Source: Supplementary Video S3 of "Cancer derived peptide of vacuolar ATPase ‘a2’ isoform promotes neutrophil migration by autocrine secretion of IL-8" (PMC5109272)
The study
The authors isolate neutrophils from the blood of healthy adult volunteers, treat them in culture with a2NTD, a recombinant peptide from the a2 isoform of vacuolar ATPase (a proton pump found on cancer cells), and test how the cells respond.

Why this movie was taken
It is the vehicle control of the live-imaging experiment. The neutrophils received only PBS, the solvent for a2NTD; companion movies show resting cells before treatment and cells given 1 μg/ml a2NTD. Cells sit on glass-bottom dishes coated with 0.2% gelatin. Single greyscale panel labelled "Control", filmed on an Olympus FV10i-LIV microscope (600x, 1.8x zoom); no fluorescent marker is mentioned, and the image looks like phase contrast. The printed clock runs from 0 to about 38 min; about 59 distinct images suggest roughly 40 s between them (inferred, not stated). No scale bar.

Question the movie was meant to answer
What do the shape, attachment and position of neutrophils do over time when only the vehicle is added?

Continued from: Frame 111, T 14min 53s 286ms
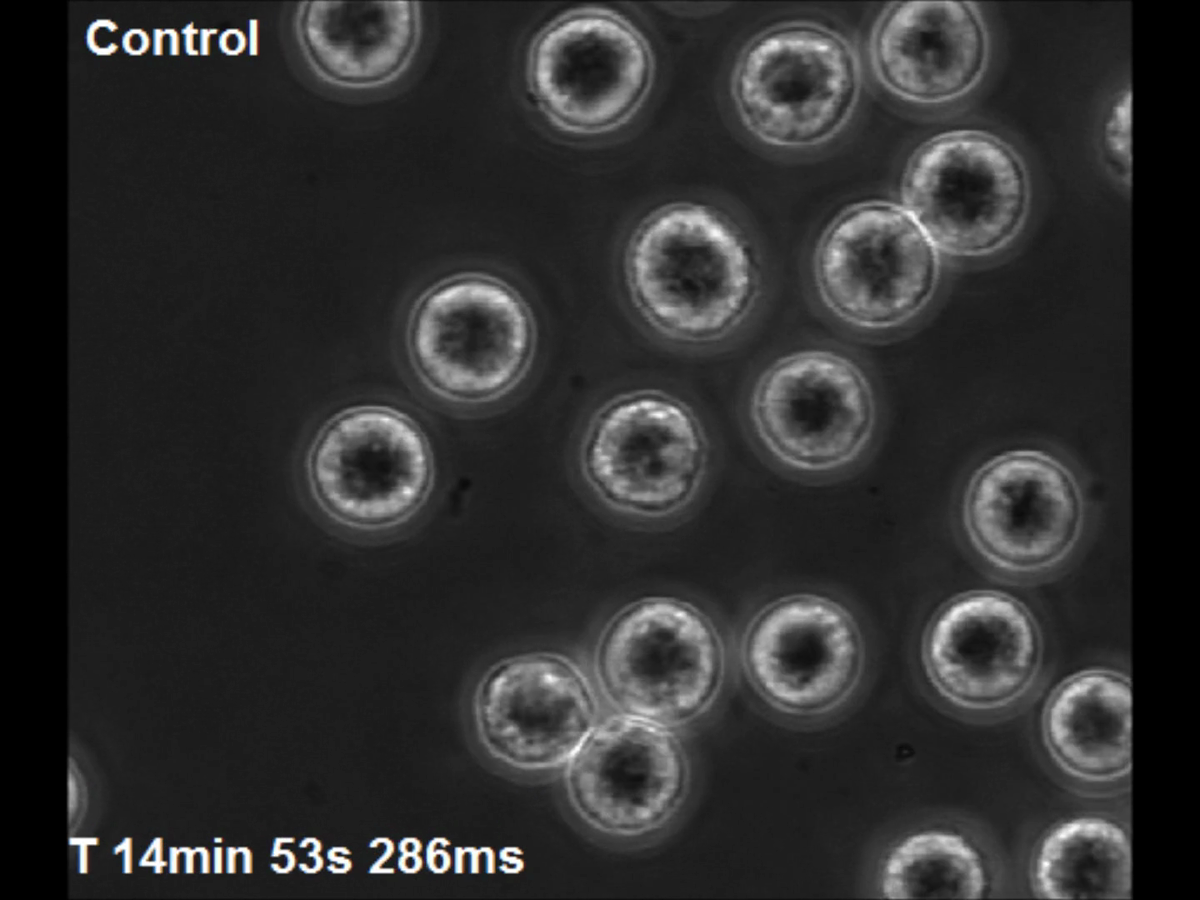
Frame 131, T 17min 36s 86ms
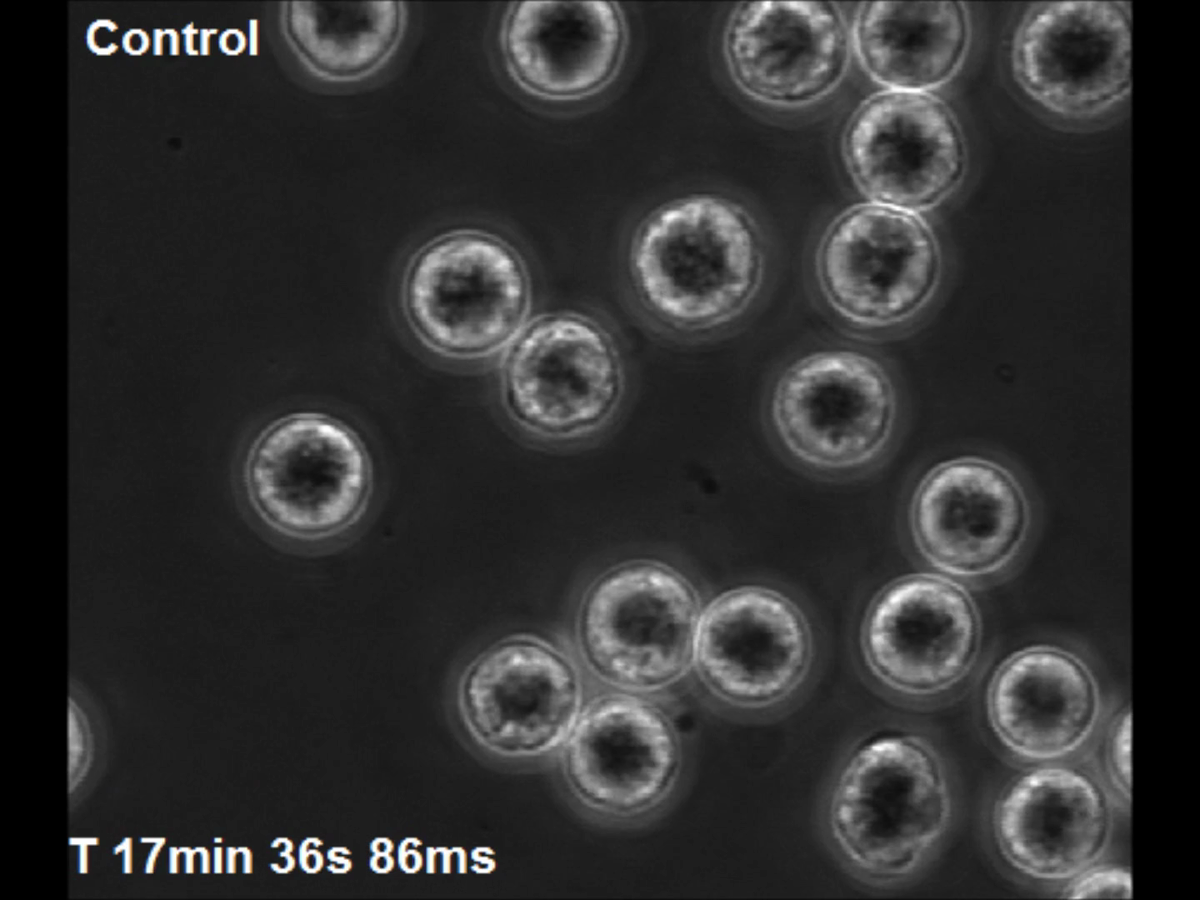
The neutrophils still exchange partners as loosely held spheres, but one near the bottom edge now has a less regular shape. It is oval, with an uneven lower margin and a dark, smooth zone at its upper end. This could be early local cortical remodelling, but tilt or uneven height could look similar. With no broad lamellipodium and much of the cell previously out of view, activation is not established; the earlier oval cell rounded up.

The upper pair first becomes part of a five-cell chain, then loses its lowest member. One neutrophil of that pair ends almost where it began while its partner pivots from beside it to above. It is not anchored, though: it moves about a fifth of a diameter in each 80 s step, a typical distance, and the two steps happen to cancel. The cell–cell contact can clearly slide.

The mottled central cell moves slowly, then covers over half a diameter in the last 80 s to meet another neutrophil, partly carried by a drift that most cells share just then. It remains round, so passive displacement still seems likelier than crawling. A fourth cell joins the lower-row trio, while the right-hand chain forms and loosens.

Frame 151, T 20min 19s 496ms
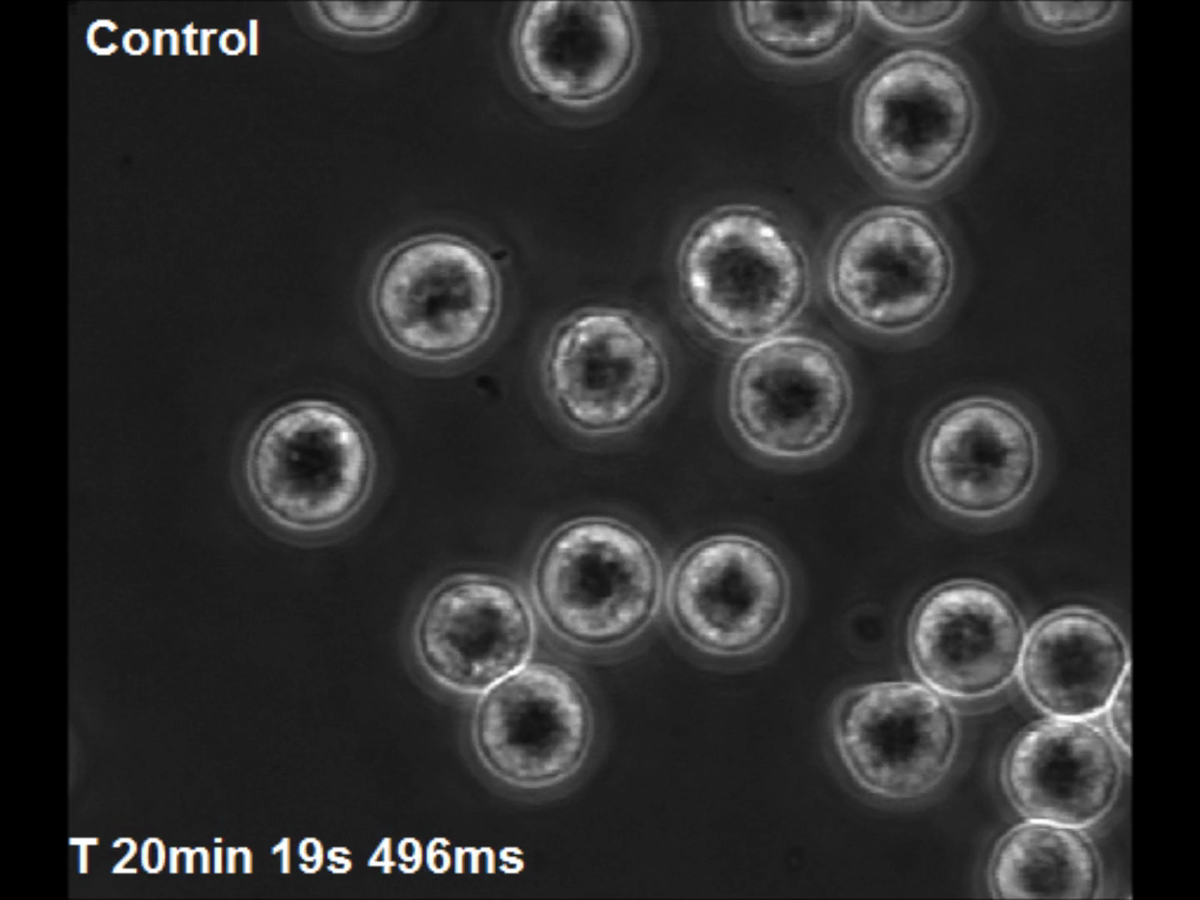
The neutrophils still behave as loosely held spheres, but a few now have uneven contours that may report local cortical activity. The oval cell near the bottom is rounder by about 19 min, so its elongation did not develop into polarity. Its irregularity instead lies along the upper margin, which later looks flattened with a blunt corner as it touches a neighbour. The mottled central neutrophil leaves its partner by about 19 min, then stays nearly in place as its outline becomes more angular. Small cortical ruffles or fluctuations could do this, as could rolling of a bumpy cell; neither cell widens or extends a lamellipodium.

The nearly stationary upper neutrophil hardly moves as its partner pulls away. The partner's side facing it tapers slightly, perhaps from brief drag at the contact, but no tether is visible. At lower right, neighbours pack together with short, straight borders while one leaves. The lower-row foursome shifts as a loose group; one member parts from it, then returns.

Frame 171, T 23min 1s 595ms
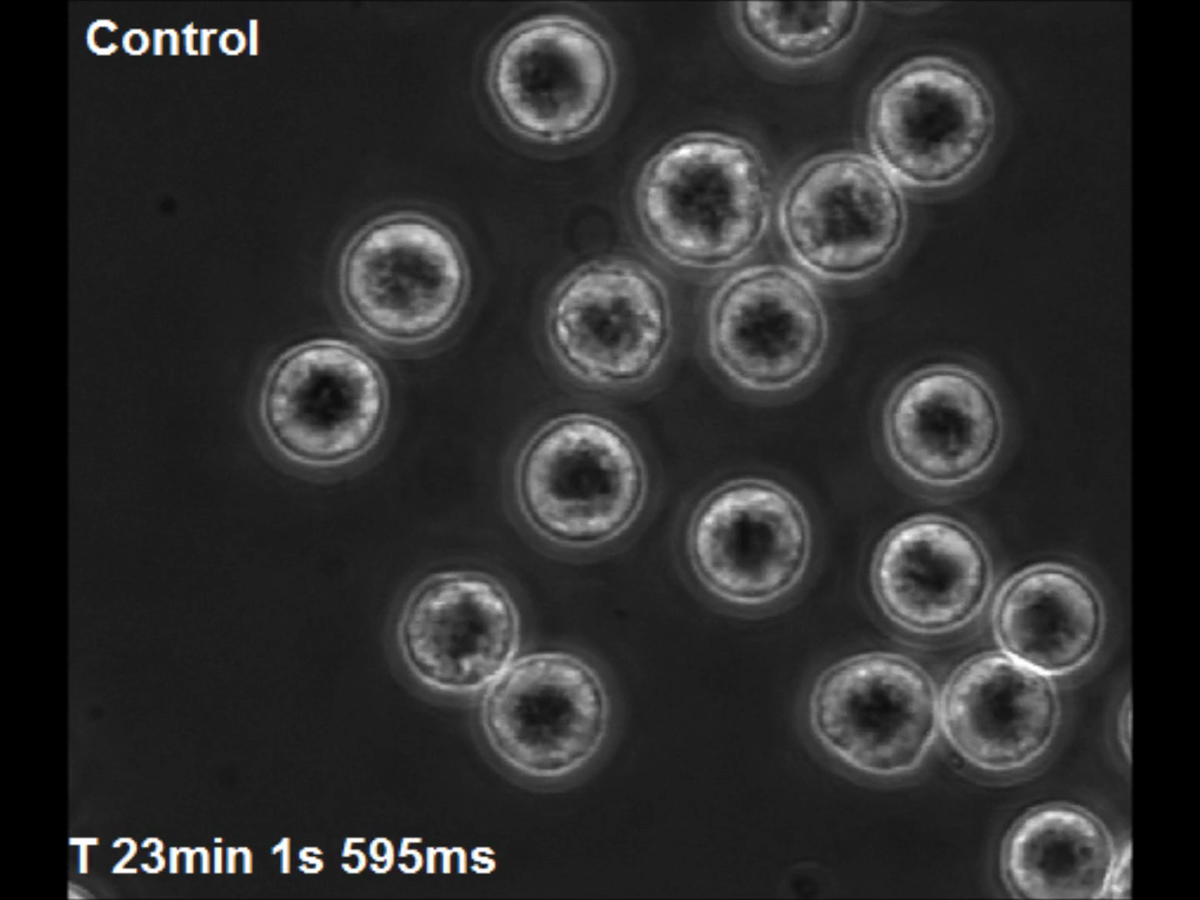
The neutrophils remain unpolarised and are carried mostly in one direction, at different times and over different distances. The largest mover in the lower-row foursome goes most of a diameter, mainly in the first 80 s, while the other departing member moves mainly in the second. Their two companions stay nearly in place, touching as they pivot. A slow common drift with independent thermal jostling of each cell would explain this.

The upper neutrophil that had kept its place now moves over half a diameter, so nothing lasting anchors it. It again touches the partner that had pulled away, whose tapered side had already rounded up by about 21 min 40 s, as expected if an elastic cortex recoils.

The mottled central cell keeps a finely uneven edge whose corners shift, and the irregular lower-right cell now has its straight edge and corner elsewhere. Local cortical activity or rotation of bumpy cells remains possible, but neither has spread or formed a leading edge. By 21 min 40 s a faint, granule-free ring a little under half a cell wide lies between the mottled cell and its upper neighbour, and at 23 min it sits against the mottled cell. It could be a vesicle, a red-cell ghost left from blood isolation, or a bleb.

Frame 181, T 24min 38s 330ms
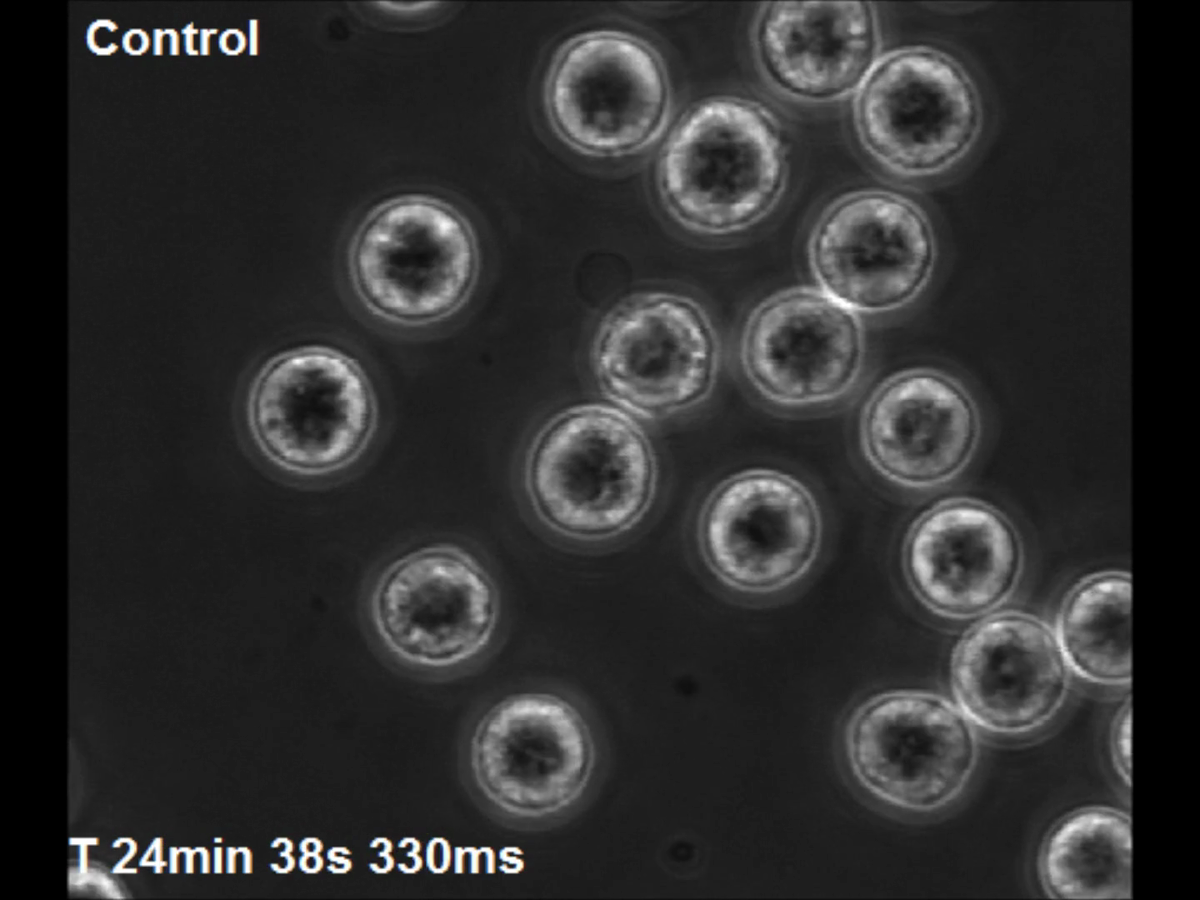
The neutrophils remain rounded and unpolarised, moving by up to about half a diameter while exchanging partners. Last interval's shared direction does not hold: the lower-row pair separates as its members move apart, while many upper and right-hand cells shift the other way together. No cell turns or extends a front as the direction changes, so a small shift of the medium or stage on top of random jostling explains this better than directed crawling.

Contacts differ in persistence. Within the upper cluster, one neutrophil loses two partners but keeps the one below, and their border is now short and straight, as if soft cortices press together. At lower right, three cells stay linked while pivoting about their contacts, so those junctions can slide; sticking is possible but not needed over one interval.

The large upper neutrophil keeps a finely uneven margin on the same side despite moving, which modestly favours local cortical ruffling over turning. The mottled cell, now touching a neighbour, is still angular, and its pale ring has shifted around its edge. The irregular lower-right cell has lost its sharp corner. None has spread.

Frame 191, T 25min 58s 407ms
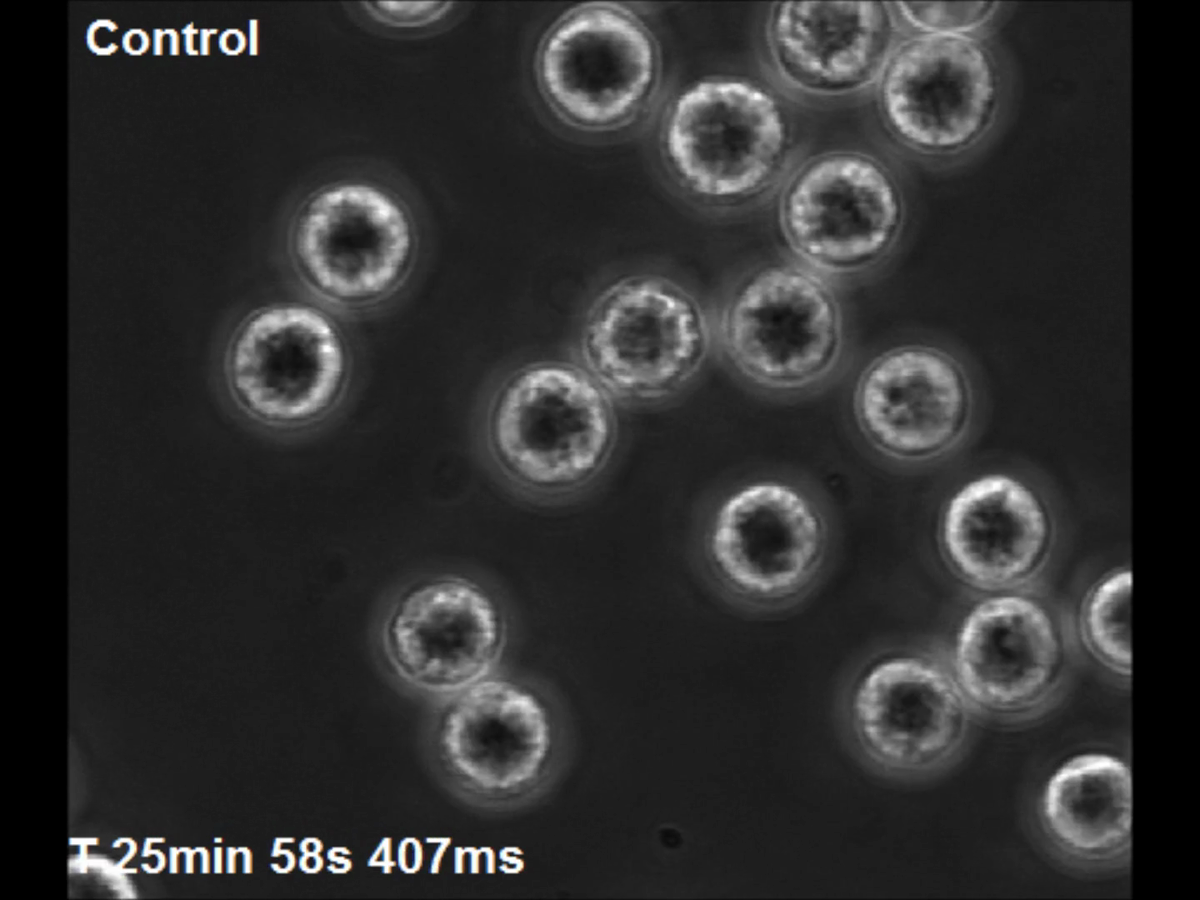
The neutrophils remain rounded and unpolarised, and new contacts form between cells that stay mobile. The two on the left close up as one moves sideways and the other moves up beneath it, while two lower cells approach from opposite directions and meet. None points a leading edge at its partner, so random jostling within a slow drift, with chance collisions, still explains this better than attraction.

The mottled cell keeps its partner as that neighbour moves about half a diameter around it, so the contact can slide. At lower right, the central cell keeps two partners but separates from the one at the edge. The short, straight border in the upper cluster is no longer distinct, although those cells stay close; a focus shift has dimmed the rims, so cortical rounding cannot be confirmed, nor can the large upper cell's ruffling. The mottled cell keeps its scalloped edge without widening, so local cortical activity remains possible but spreading is still absent.

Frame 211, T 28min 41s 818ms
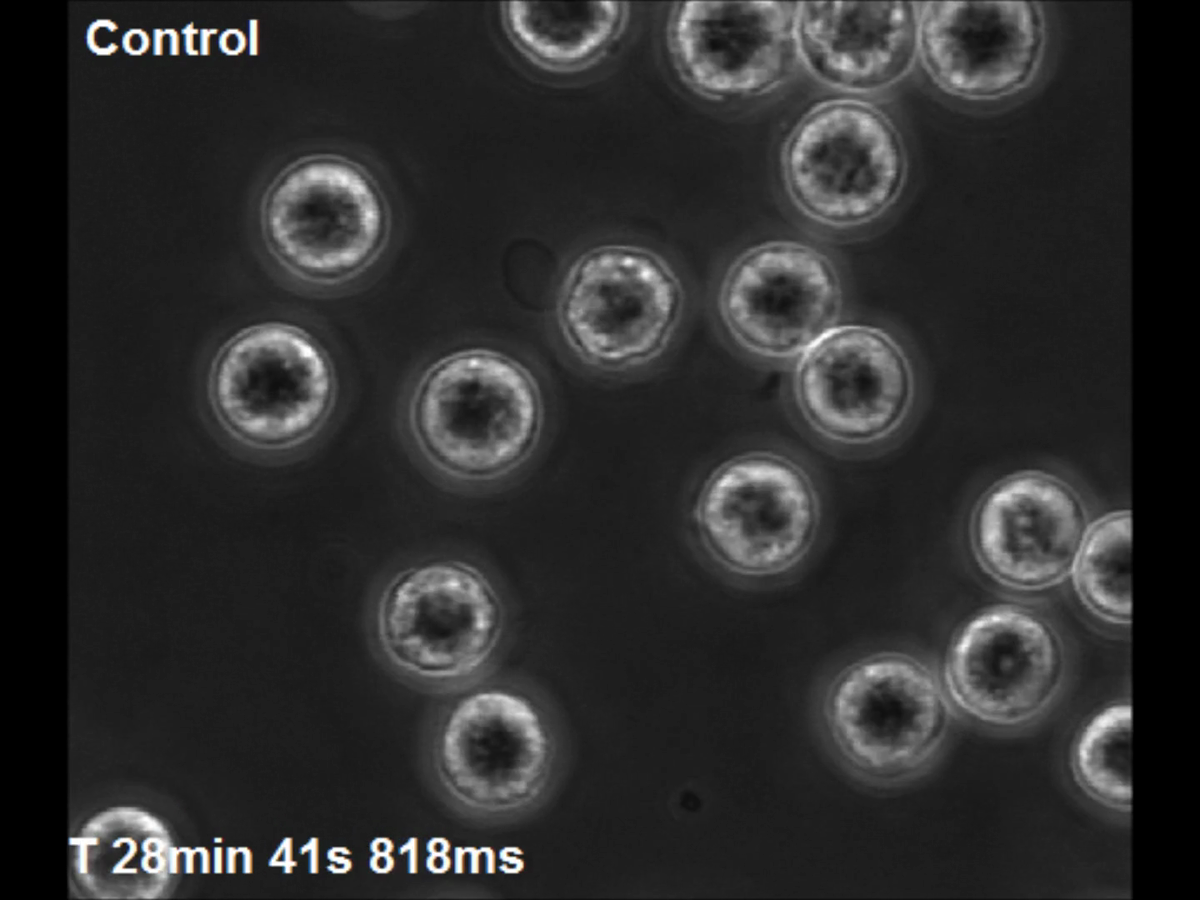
The neutrophils still trade contacts as loosely held, unpolarised spheres, and the pairings formed in the last interval do not last. The left pair and the lower pair both reopen, and the mottled cell's partner moves over half a diameter away after 27 min 21 s, staying round with no visible tether. That partner's earlier sliding contact was therefore weak. Meanwhile the neutrophil just below the upper group packs under it, and the cell it left gains another neighbour, which pivots around it while touching.

The irregular lower-right cell changes most. At 27 min 21 s its outline is lobed, with a shallow notch and a smooth clear rim, and 80 s later it is nearly circular. Its cortex has recovered an even contour, so the irregularity it had carried for about ten minutes was reversible and did not lead to polarity; tilt could contribute.

The mottled cell hardly moves in the last 80 s. Its scalloped contour changes shape while its interior pattern stays in nearly the same orientation, which favours local cortical activity over turning. Its pale ring, still attached, changes from round to an upright oval, so it is soft. At nearly 29 min PBS has still produced no visible spreading.

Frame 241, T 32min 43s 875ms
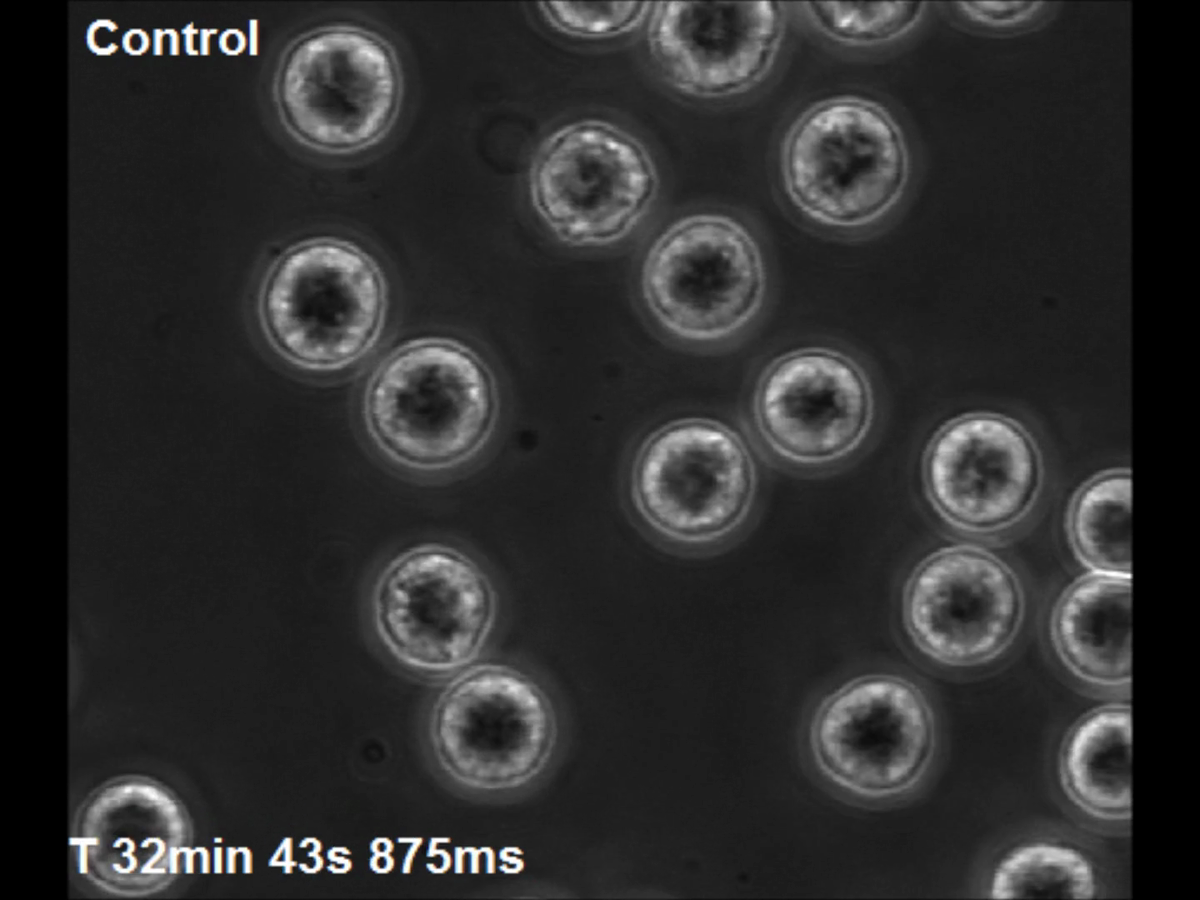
The neutrophils stay rounded and unpolarised, while the scalloped (mottled) cell keeps its unusual companion. The faint, granule-free ring stays at its side as the cell moves about one diameter, and changes from upright to elongated to rounder. This suggests a soft, attached, low-density compartment: a vesicle, a red-cell ghost left from blood isolation, or a membrane bleb. A thin protrusion is less likely, given its mostly closed outline. It has now lasted about 11 min, whereas a bleb's growth and retraction is taken to last about a minute in other work (PMC4632591), so an ordinary bleb fits poorly. The cell still has no leading edge.

Other contacts remain temporary. The bright-bordered central pair opens by 30 min with both cells round. A lower-right chain of three lasts from about 30 to 31 min 20 s, then loses its lowest member. The upper group moves away from its packed neighbour, and two left cells meet in the last 80 s. The upper-left cell travels about a diameter while the lower-left pair barely moves, a spread that random jostling on a slow common drift can produce without any difference in grip.

